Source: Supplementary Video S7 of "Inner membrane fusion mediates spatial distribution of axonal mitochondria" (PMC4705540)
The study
The authors film mitochondria inside single motor neuron axons of dissected third-instar Drosophila larvae, and use image analysis to ask how mitochondrial fusion and fission relate to where mitochondria sit along the axon.

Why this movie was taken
It belongs to a photobleaching assay used as an independent check on the image analysis. Control larva (SG26 > mitoGFP, no knockdown): mito-GFP (white) labels mitochondria in one axon of a segmental nerve, about 500 µm from the ventral ganglia. Mitochondria in the region were first bleached with a full-power 488 nm laser, cutting their intensity by about 80%; stationary ones were identified by their residual signal. Full-intensity mitochondria can later move in from outside the bleached region. Single panel, widefield camera, 100x objective, 30 frames per minute (2 s apart). The printed number is time in seconds, 1558 to 2174; whether zero is the end of bleaching is not stated for this movie. Scale bar 5 µm.

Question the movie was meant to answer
Do the brightness, size or position of the mitochondria in the bleached region change over time, and if so, when and how?

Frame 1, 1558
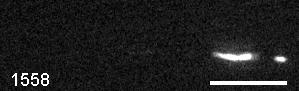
This is a stretch of a single motor neuron axon, about 19 µm long, whose mitochondria carry mito-GFP; the axon's cytoplasm and microtubules are unlabelled. In axons generally, kinesin-1 carries mitochondria outward and dynein carries them back along microtubules, while others stay docked and supply ATP and calcium buffering locally. Mitofusin (Marf in flies) and Opa1 fuse the outer and inner membranes, and Drp1 divides them. If the GFP is in the matrix, fusion lets it spread between partners. Bleaching exploits this: a dimmed stationary mitochondrion that fuses with an unbleached arrival should brighten as the arrival gives up signal, whereas one that is merely passed should stay dim.

At 1558 s the axon holds two bright, separate mitochondria, an elongated one nearly 3 µm long and a compact one of about 0.7 µm, with a gap of a little over 1 µm between them. Their strong signal suggests that they entered unbleached from outside, though one frame cannot exclude bright display scaling or earlier recovery by fusion. Along the rest of the axon there is only a trace barely above noise, possibly a bleached resident, and the enlarged stretch shows no distinct mitochondrion. Neither motion nor direction can be judged yet.

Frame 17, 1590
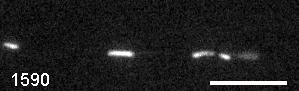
Three bright mitochondria travel the same way along the axon, probably on the same class of motor, though orientation is unmarked so kinesin and dynein cannot be told apart. The 3 µm object at 1558 s was not a single stable mitochondrion: by 1564 s it had resolved into two of about 1.5 µm, through parting of overlapped neighbours or fission. The leader runs at about 0.2 µm/s; the second pauses until about 1574 s, advances roughly 2 µm and stops again.

Their departure uncovers a dim, stationary mitochondrion, probably a bleached resident. The compact mitochondrion slows roughly fourfold over it from 1568 to 1580 s, then leaves at about 0.16 µm/s. The resident remains dim, so their brightness together was probably just overlap; prolonged contact did not produce obvious matrix mixing, although minor exchange cannot be excluded. The leader also crosses the faint trace ahead without brightening it. Another bright mitochondrion entered at the far end by 1568 s and shifts back and forth.

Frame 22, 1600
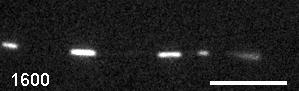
The three travelling mitochondria keep moving the same way but in bursts, as expected if each one's motors engage and stall independently. The leader covers about 2.5 µm in 10 s, slow until 1592 s and then mostly 0.2 to 0.3 µm/s. The second mitochondrion, stopped when last described, resumes, stalls from 1594 to 1596 s and advances again, about 2.2 µm in all. The compact one manages only about 1.4 µm in steps. It nearly touches the second at 1598 s, but by 1600 s a gap of about 1 µm has reopened, so this was an approach without lasting fusion.

The resident stays in place and dim; its apparent lengthening is probably its near end emerging from under the departing compact mitochondrion. The leader brightens and the compact one dims without either visibly joining a partner, so focus is the likelier cause than matrix exchange. The far-end mitochondrion only jitters, with the leader now about 3 µm away.

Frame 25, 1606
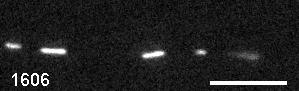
The three travelling mitochondria now differ sharply in speed, which fits separate motor teams on each rather than bulk axoplasmic flow. The leader accelerates from about 0.2 to 0.4 µm/s, its fastest run so far, covering roughly 2 µm. The second mitochondrion starts at nearly 0.3 µm/s, then slows by about half after 1602 s, tilting as it goes, perhaps as it follows a slightly different track. The compact mitochondrion almost stalls, so its gap to the second widens from about 1 to 2 µm and the chance of fusion between them recedes for now.

The leader keeps its 1.7 µm length and narrows a little by 1606 s without touching a partner, so its earlier brightening was probably focus, as suggested. It is now just over 1 µm from the far-end mitochondrion, which shifts about 0.3 µm toward it after 1602 s, little more than its earlier jitter. The resident remains dim and in place, with no sign of delayed GFP recovery.

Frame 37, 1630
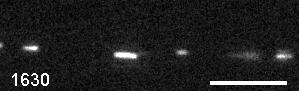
The leader brakes from 0.4 to about 0.1 µm/s as it nears the far-end mitochondrion, and by 1622 s the two meet end to end with a notch still between them. At 1626 s they form one brighter, thicker body, but by 1630 s a mitochondrion of about 1 µm lies apart from another at the axon's edge of view. Its length matches the far-end one, so the simplest reading is that the far-end mitochondrion reversed past the leader, perhaps by switching motors. Transient fusion followed by fission is possible, since both began bright and matrix exchange would be hard to see.

The second mitochondrion creeps, then runs at about 0.3 µm/s after 1626 s. The compact one advances about 1.2 µm and slips back slightly, so the two separate further.

A fourth traveller enters behind them by 1618 s. Its flickering brightness is probably focus. It creeps to about 1 µm from the still-dim resident, potentially setting up another fusion test.

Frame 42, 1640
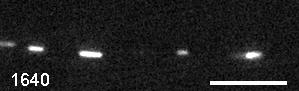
The fourth traveller reaches the bleached resident, so the fusion test is now under way. After hesitating until 1632 s it runs at about 0.3 µm/s, overlaps the resident's near end by 1636 s and slows to about 0.1 µm/s on top of it. The traveller looks shorter and brighter by 1640 s, while the resident's uncovered end stays dim. Matrix mixing should spread signal into the resident at the traveller's expense, so overlap plus a focus change, or the traveller tilting or compacting, explains this better than fusion so far; slow exchange may yet appear.

The second mitochondrion runs at 0.3 to 0.4 µm/s, then nearly stalls, bending briefly at 1636 s but keeping its 1.5 µm length. The compact one slips back about 0.5 µm and returns, perhaps tethered or in a motor tug-of-war. The far-end mitochondrion's reversal ends after about 0.4 µm. The one beyond it left view, and at 1640 s a dim mitochondrion enters there, either that one returning or a newcomer.

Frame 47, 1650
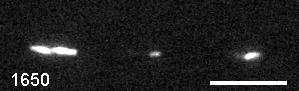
Opposing mitochondrial traffic converges at the far end, creating another possible fusion site. The dim arrival heads toward the others, against the main traffic, at up to about 0.2 µm/s, and by 1648 s lies end to end with the far-end mitochondrion, which has only jittered. Its visible length of about 1.5 µm fits a returning, out-of-focus leader, though a newcomer remains possible.

The second mitochondrion speeds up to about 0.2 µm/s, flexes at 1644 s and joins the cluster by 1650 s. Three bodies then appear as two, separated by a notch, with the newly positioned one brighter and the second slightly thicker. Overlap on neighbouring tracks is the simplest reading; fusion is possible, but a single merged frame cannot show it.

The compact mitochondrion escapes its earlier stall, covering about 1.8 µm, so that arrest was reversible. The fourth traveller is essentially parked on the bleached resident, whose exposed end remains dim after about 14 s of overlap, favouring docking or overlap over rapid matrix mixing.

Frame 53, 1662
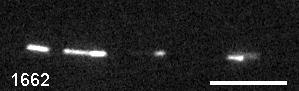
The crowd at the far end sorts itself into two units, one of which may be joined. Its members pile into one body of about 2.2 µm at 1652 s, and by 1658 s a mitochondrion of about 1.4 µm, matching the second traveller, lies on the far side, so it probably slid past. The rest forms a 2.8 µm unit with a thin tail and a thick head, plausibly the counter-moving arrival plus the far-end mitochondrion. It runs against the main traffic, its head reaching about 0.5 µm/s, then halts at 1658 s. Tail and head move together at constant length, suggesting tethering or fusion, though the persistent brightness step could equally reflect overlap, and both began bright.

The fourth traveller leaves the bleached resident after 1658 s, accelerating to about 0.4 µm/s. The uncovered resident is still dim after roughly 25 s of overlap, so substantial matrix mixing is unlikely. The compact mitochondrion shuttles back and forth, ending slightly backward.

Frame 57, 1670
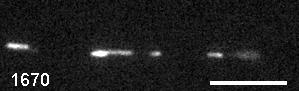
The apparent joined unit comes apart as an overlap, correcting my earlier suggestion of tethering or fusion. The thin mitochondrion keeps moving against the main traffic and slides past the nearly stationary bright head: its tail shortens on one side at 1666 s as a tip appears on the other, and by 1668 s it projects wholly from the opposite side. It reaches roughly 0.5 µm/s, then slows, probably on a track alongside the head. Neither brightness evens out, though both began bright. The thin one now lies about 1 µm from the compact mitochondrion, which creeps toward it by only 0.3 µm, so another encounter is possible.

The fourth traveller moves 1.3 µm with a pause at 1666–1668 s and clears the resident completely. The exposed resident is still dim along its full 1.5 µm, strengthening the case against substantial matrix mixing.

The second traveller creeps until 1666 s, then runs at 0.3 µm/s. Its uneven brightness and brief notch at 1668 s do not persist as a split, so fission is unsupported.

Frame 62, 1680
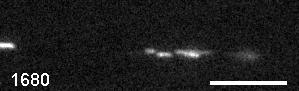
A counter-moving pair now threads through the main traffic. The bright head, previously near-stationary, leaves its spot by 1672 s and runs against the main flow at about 0.4 µm/s, so its earlier jitter was a reversible pause rather than firm anchoring. Ahead of it, the thin mitochondrion averages roughly 0.5 µm/s and emerges beyond the compact one by 1676 s.

The head then overlaps the compact mitochondrion. By 1680 s a body of about 1.0 µm lies beyond a smaller one of about 0.65 µm, slightly offset sideways. These lengths match the originals in swapped order, favouring passage on neighbouring tracks over lasting fusion. The head's dimming could be focus; brief matrix exchange cannot be excluded.

The fourth traveller advances at up to about 0.3 µm/s and meets the thin mitochondrion end to end at 1678 s; by 1680 s they overlap. The thin one's tip apparently lies just over 1 µm from the still-dim resident, setting up another possible fusion test. The second traveller is leaving view at about 0.1 µm/s.

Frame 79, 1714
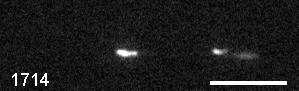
The bleached resident gets a second fusion test and again stays dim. The thin counter-mover runs over it at roughly 0.5 to 0.6 µm/s: by 1686 s their overlap is brightest over the resident, but by 1692 s the thin one is clear and leaving view. The resident's sharper outline at 1714 s looks like focus rather than GFP gain, so there is no evidence of substantial matrix mixing in this brief contact.

The head and fourth traveller meet as a 1.8 µm body at 1686 s, then appear as two 1 µm bodies. Both shift about 0.8 µm with the main traffic before parting by 1702 s. Their similar lengths make identities uncertain, but passage is simplest. One, probably the head, runs at about 0.3 µm/s, then slows to 0.06 µm/s just short of the resident, setting up a third test.

The other catches the stalled compact mitochondrion. They separate briefly at 1702 s, then advance together; their combined span shrinks from 1.8 to 1.4 µm as the leading part brightens, favouring renewed overlap, although fusion remains possible.

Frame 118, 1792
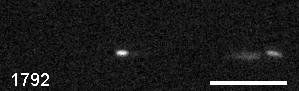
The bleached resident goes through its longest fusion test so far and again stays dim. The mitochondrion waiting beside it, probably the head, holds still until 1738 s, then jumps about 1 µm within 2 s onto the resident's near half. It creeps along it, slightly offset, with a few short hops after 1780 s, and is still over its far end at 1790 s. By 1792 s it lies clear on the far side. After about 50 s of overlap the resident keeps much the same length and is, if anything, slightly dimmer than before. The visitor does dim as it jumps, as a GFP donor would, but the resident shows no matching gain and the visitor has rebrightened by 1778 s, so focus explains it better. Small exchange remains possible.

The overlapped pair separates, arguing against lasting fusion. It shortens to about 1.2 µm at 1726 s, lies end to end at 1730 to 1740 s and is apart by 1750 s. The longer member travels with the main traffic at about 0.15 µm/s and leaves view by 1792 s. The other, probably the compact one, parks beside the faint trace, which also stays dim; its stall could reflect docking or disengaged motors.

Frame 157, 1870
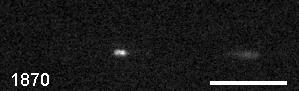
The axon falls quiet as transport gives way to stationary mitochondria. The last visitor, probably the head, darts about 1.5 µm further against the earlier main traffic between 1792 and 1794 s, at roughly 0.7 µm/s. It then slips back about 0.8 µm by 1802 s, holds until 1810 s and leaves view by 1812 s, as expected if its motors engage intermittently or pull against each other. It is brighter at 1806 s than while waiting beside the resident, with no partner to supply GFP, which strengthens the case that its earlier dimming was focus rather than donation. No new mitochondrion is seen entering afterwards.

The bleached resident, now alone, holds its place and does not brighten during about 60 s without contact. If anything it fades slightly, perhaps through imaging bleaching or focus, so there is no sign of delayed recovery.

The probable compact mitochondrion stays within about 0.1 µm of its parking spot for 78 s, favouring docking or disengaged motors over a brief stall. It dims and rebrightens without lasting shape change, while the adjoining trace stays barely detectable rather than gaining GFP, so their proximity gives no evidence of matrix mixing.

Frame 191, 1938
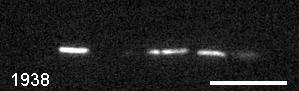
Transport resumes in both directions after about 95 s of quiet, so the lull reflected sparse traffic or stalled motors rather than lasting loss of motility. Until 1904 s only the parked compact mitochondrion and the dim resident are evident; by 1916 s bright mitochondria have entered from both sides. Two run against the earlier main traffic, at about 0.3 to 0.4 µm/s, the second then slowing to below 0.1 µm/s.

The first overlaps the compact mitochondrion by 1926 s. By 1938 s they lie end to end, notch between, about 2 µm beyond the parking spot, so the parking was reversible. The compact one has moved from one end of the faint trace to the other, perhaps tethered to its visitor or by engaging its own motors. The compact one remains distinct, and the exposed trace stays dim, so neither contact has yet mixed matrix visibly.

A 1.9 µm mitochondrion crosses the bleached resident with the main traffic at about 0.25 µm/s. The uncovered resident remains dim, again giving no evidence of substantial mixing. That traveller now faces the pair across about 0.6 µm.

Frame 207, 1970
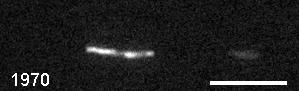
The compact mitochondrion appears to fuse with the bleached one that had shown only as the faint trace, the first clear sign of matrix mixing in this axon. Until 1948 s it sits bright and separate at one end of the trace, while its visitor leaves at about 0.5 µm/s, so that contact was not lasting fusion. At 1950 s, a single 2 s frame later, its bright spot has gone and the whole exposed length of the trace, almost 2 µm, has brightened about two- to threefold, even at the end farthest from the contact. This is what fusion of both membranes would produce, as a small full-intensity mitochondrion shares its matrix GFP with a larger bleached one. The 1.9 µm traveller reaches the site only as the spot disappears and leaves much of it uncovered at 1950 s. It gains no more signal than overlap with the dim body would add, so it probably neither hides the compact one nor carries it off. Focus is unlikely, because the resident does not brighten with the trace.

The visitor passes that traveller, then crosses the resident by 1954 s, which remains dim. It lingers at the edge of view and is gone by 1970 s.

The traveller continues with the main traffic at 0.12 to 0.2 µm/s. The other bright mitochondrion slips back, creeps, then runs toward it at 0.2 µm/s; at 1970 s they lie end to end over the dim body, with a faint join.

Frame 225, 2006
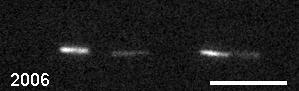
The two full-intensity mitochondria that met over the dim body probably pass on neighbouring tracks. They overlap completely in one thick 2.1 µm body at 1982 s, then part by 1994 s with their original lengths of about 1.9 µm. Similar sizes would allow a bounce, but the body heading against the main traffic keeps the same sideways offset before and after, which favours passage and argues against lasting fusion. Both move in bursts: the counter-mover runs at 0.36 µm/s, slows to 0.06, then runs again at 0.3, while its partner accelerates to about 0.25 µm/s with the main traffic.

Their departure exposes the probable fusion product and shows that the change has lasted. It is a stationary mitochondrion of about 2.4 µm, at least twice as bright along its length as the trace had been and filled fairly evenly. Its total GFP is roughly 80% of the compact mitochondrion and trace together before they joined, as sharing would predict. No compact bright spot has reappeared, and the traveller that covered the site leaves no brighter than it arrived, so it is not carrying the compact one away. The fused body gains nothing obvious from this crossing.

At 2006 s the counter-mover reaches the resident, which is still dim.

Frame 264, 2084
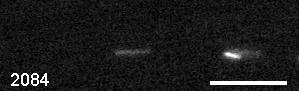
The bleached resident undergoes another prolonged fusion test without visible recovery. The counter-mover clears it quickly, apparently at about 0.5 µm/s, and is leaving view by 2018 s. A roughly 1.1 µm bright mitochondrion, probably a newcomer given its shorter length, reaches the resident by 2046 s. It creeps past at an average of 0.07 to 0.08 µm/s, slips back about 0.3 µm at 2074 s and advances again, mostly offset to one side. After nearly 40 s of overlap it remains bright and the exposed resident stays dim, favouring side-by-side passage, perhaps with weak docking, over substantial matrix mixing.

The other full-intensity traveller moves with the main traffic, pauses from about 2032 to 2046 s, then leaves view by 2058 s.

The 2.3 µm fused mitochondrion stays in place, and the compact one does not reappear, as expected if the fusion is lasting. It fades a little until about 2045 s and then sharpens without a partner, probably through focus. Even at its faintest, however, it is about twice as bright as the trace had been, so the gain at 1950 s was not a passing focus change.

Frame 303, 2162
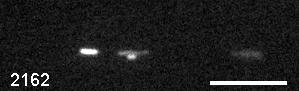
Both dim mitochondria, the bleached resident and the fused body, are now tested by full-intensity travellers moving with the main traffic, and neither gains signal from them. The 1.1 µm visitor leaves the resident by 2098 s but creeps at about 0.04 µm/s until 2122 s. It then speeds up to about 0.2 to 0.3 µm/s, as if released from a weak dock or newly engaged by its motors. It crosses the 2.3 µm fused mitochondrion, from one end at 2136 s to the other at 2150 s, and is 1.3 µm clear by 2162 s, still bright and full length, so passage is likelier than substantial matrix mixing. The two dim bodies are each roughly a third brighter than around 2030 s, but the fused one had brightened before any contact, so focus probably explains this.

A compact mitochondrion of about 0.6 µm follows from the edge of view. It is probably a newcomer, since the earlier compact one vanished within view at the fusion site. It slows roughly fourfold over the resident between 2110 and 2122 s, then runs at 0.15 to 0.2 µm/s, leaving the resident dim and blurred. By 2162 s it overlaps the fused mitochondrion, offset sideways, so this contact is undecided.

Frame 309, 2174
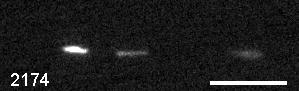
The undecided contact resolves as passage: the compact mitochondrion slides off the 2.3 µm fused mitochondrion and leaves it with no clear step in brightness. It barely advances until 2164 s, then covers about 1 µm between 2166 and 2168 s (0.5 µm/s), as if freed from a drag or newly engaged by its motors. It emerges compact and bright, so there is no evidence of substantial matrix mixing.

The 1.1 µm traveller ahead slips back about 0.3 µm at 2168 s before resuming at about 0.2 µm/s. The compact one catches it by 2172 s, making a body of about 1.7 µm, close to their summed lengths, with a dimmer tail. By 2174 s they still move together and the step is less distinct. Docking or partial overlap suffices; fusion is possible, but both began bright and the recording ends here.

The bleached resident remains in place and unrecovered after repeated crossings. The fused mitochondrion, by contrast, still holds the GFP gained at 1950 s, more than 220 s later, so that remains the one event in which contact was followed by lasting recovery.

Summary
In this axon, motile mitochondria run past docked ones, probably carried on microtubules by kinesin and dynein. Fusion should let matrix GFP spread from a bright, unbleached arrival into a dim, bleached partner. From 1558 to 1640 s most traffic ran one way, in independent bursts of up to about 0.4 µm/s. Between 1640 and 1700 s counter-movers threaded through it, and apparent joins came apart again, mostly as overlap and passage. Traffic then thinned: from about 1812 to 1904 s only a parked compact mitochondrion and dim, bleached ones remained. Two-way transport resumed by 1916 s. The bleached resident stayed dim through many crossings, including overlaps of about 25 s (1636–1660), 50 s (1740–1790) and 40 s (2046–2086). At the faint trace, however, the compact mitochondrion disappeared between 1948 and 1950 s as the whole trace brightened two- to threefold. The result, a stationary mitochondrion of about 2.3 µm, persisted to 2174 s, as expected when a small, full-intensity mitochondrion fuses with a larger bleached one. Such exchange between moving and stationary mitochondria has been proposed to keep distant axonal mitochondria healthy (PMC8216566).

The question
Yes: one stationary bleached mitochondrion recovers and another does not. The trace is barely detectable from 1558 s until 1948 s, then brightens in a single 2 s step at 1950 s, along its length, as the compact mitochondrion touching its end is lost. Afterwards it stays in place, about 2.3 µm long, and at least twice as bright as before to the end. Soon after, its total signal is roughly 80% of the compact mitochondrion and trace together before the step. Fusion at 1948–1950 s is therefore much the best explanation. A traveller arrived then, but it left much of the spot uncovered at 1950 s and carried away no extra signal. Membranes are not resolved, so fusion is inferred from the GFP. The bleached resident keeps its place and rough length of 1.5–2 µm. It fades by about a third by 2040 s and partly rebrightens later, probably with focus, but never exceeds its early brightness, so contact alone does not restore GFP. Moving mitochondria change position continually; their brightness changes are mostly overlap or focus.

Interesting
First, overlap rarely led to fusion: the resident met about ten visitors without visible recovery. Orientation, separate tracks or fusion competence may limit it. The lack of recovery is clear; the cause is a guess. Photoactivatable matrix GFP with higher-resolution 3D imaging, with and without Marf, would test this.

Second, several travellers slowed over the resident, roughly fourfold at 1568–1580 and 2110–2122 s, then sped up. This could be weak tethering, crowding or a microtubule feature there. I am moderately sure of the slowing in these cases, but others crossed fast and chance pauses are possible. Mapping pauses against resident positions in many axons, with microtubules labelled, would test it.

Third, the compact mitochondrion parked at one end of the trace for about 170 s without mixing, moved to the other end by 1938 s, and fused about 10 s later. Long proximity alone was therefore not enough; end-to-end alignment at the new site may have mattered. This is one event, so confidence in the cause is low. Comparing fusion rates for end-to-end and side-by-side contacts, and altering docking or motor attachment through Miro, would test it.

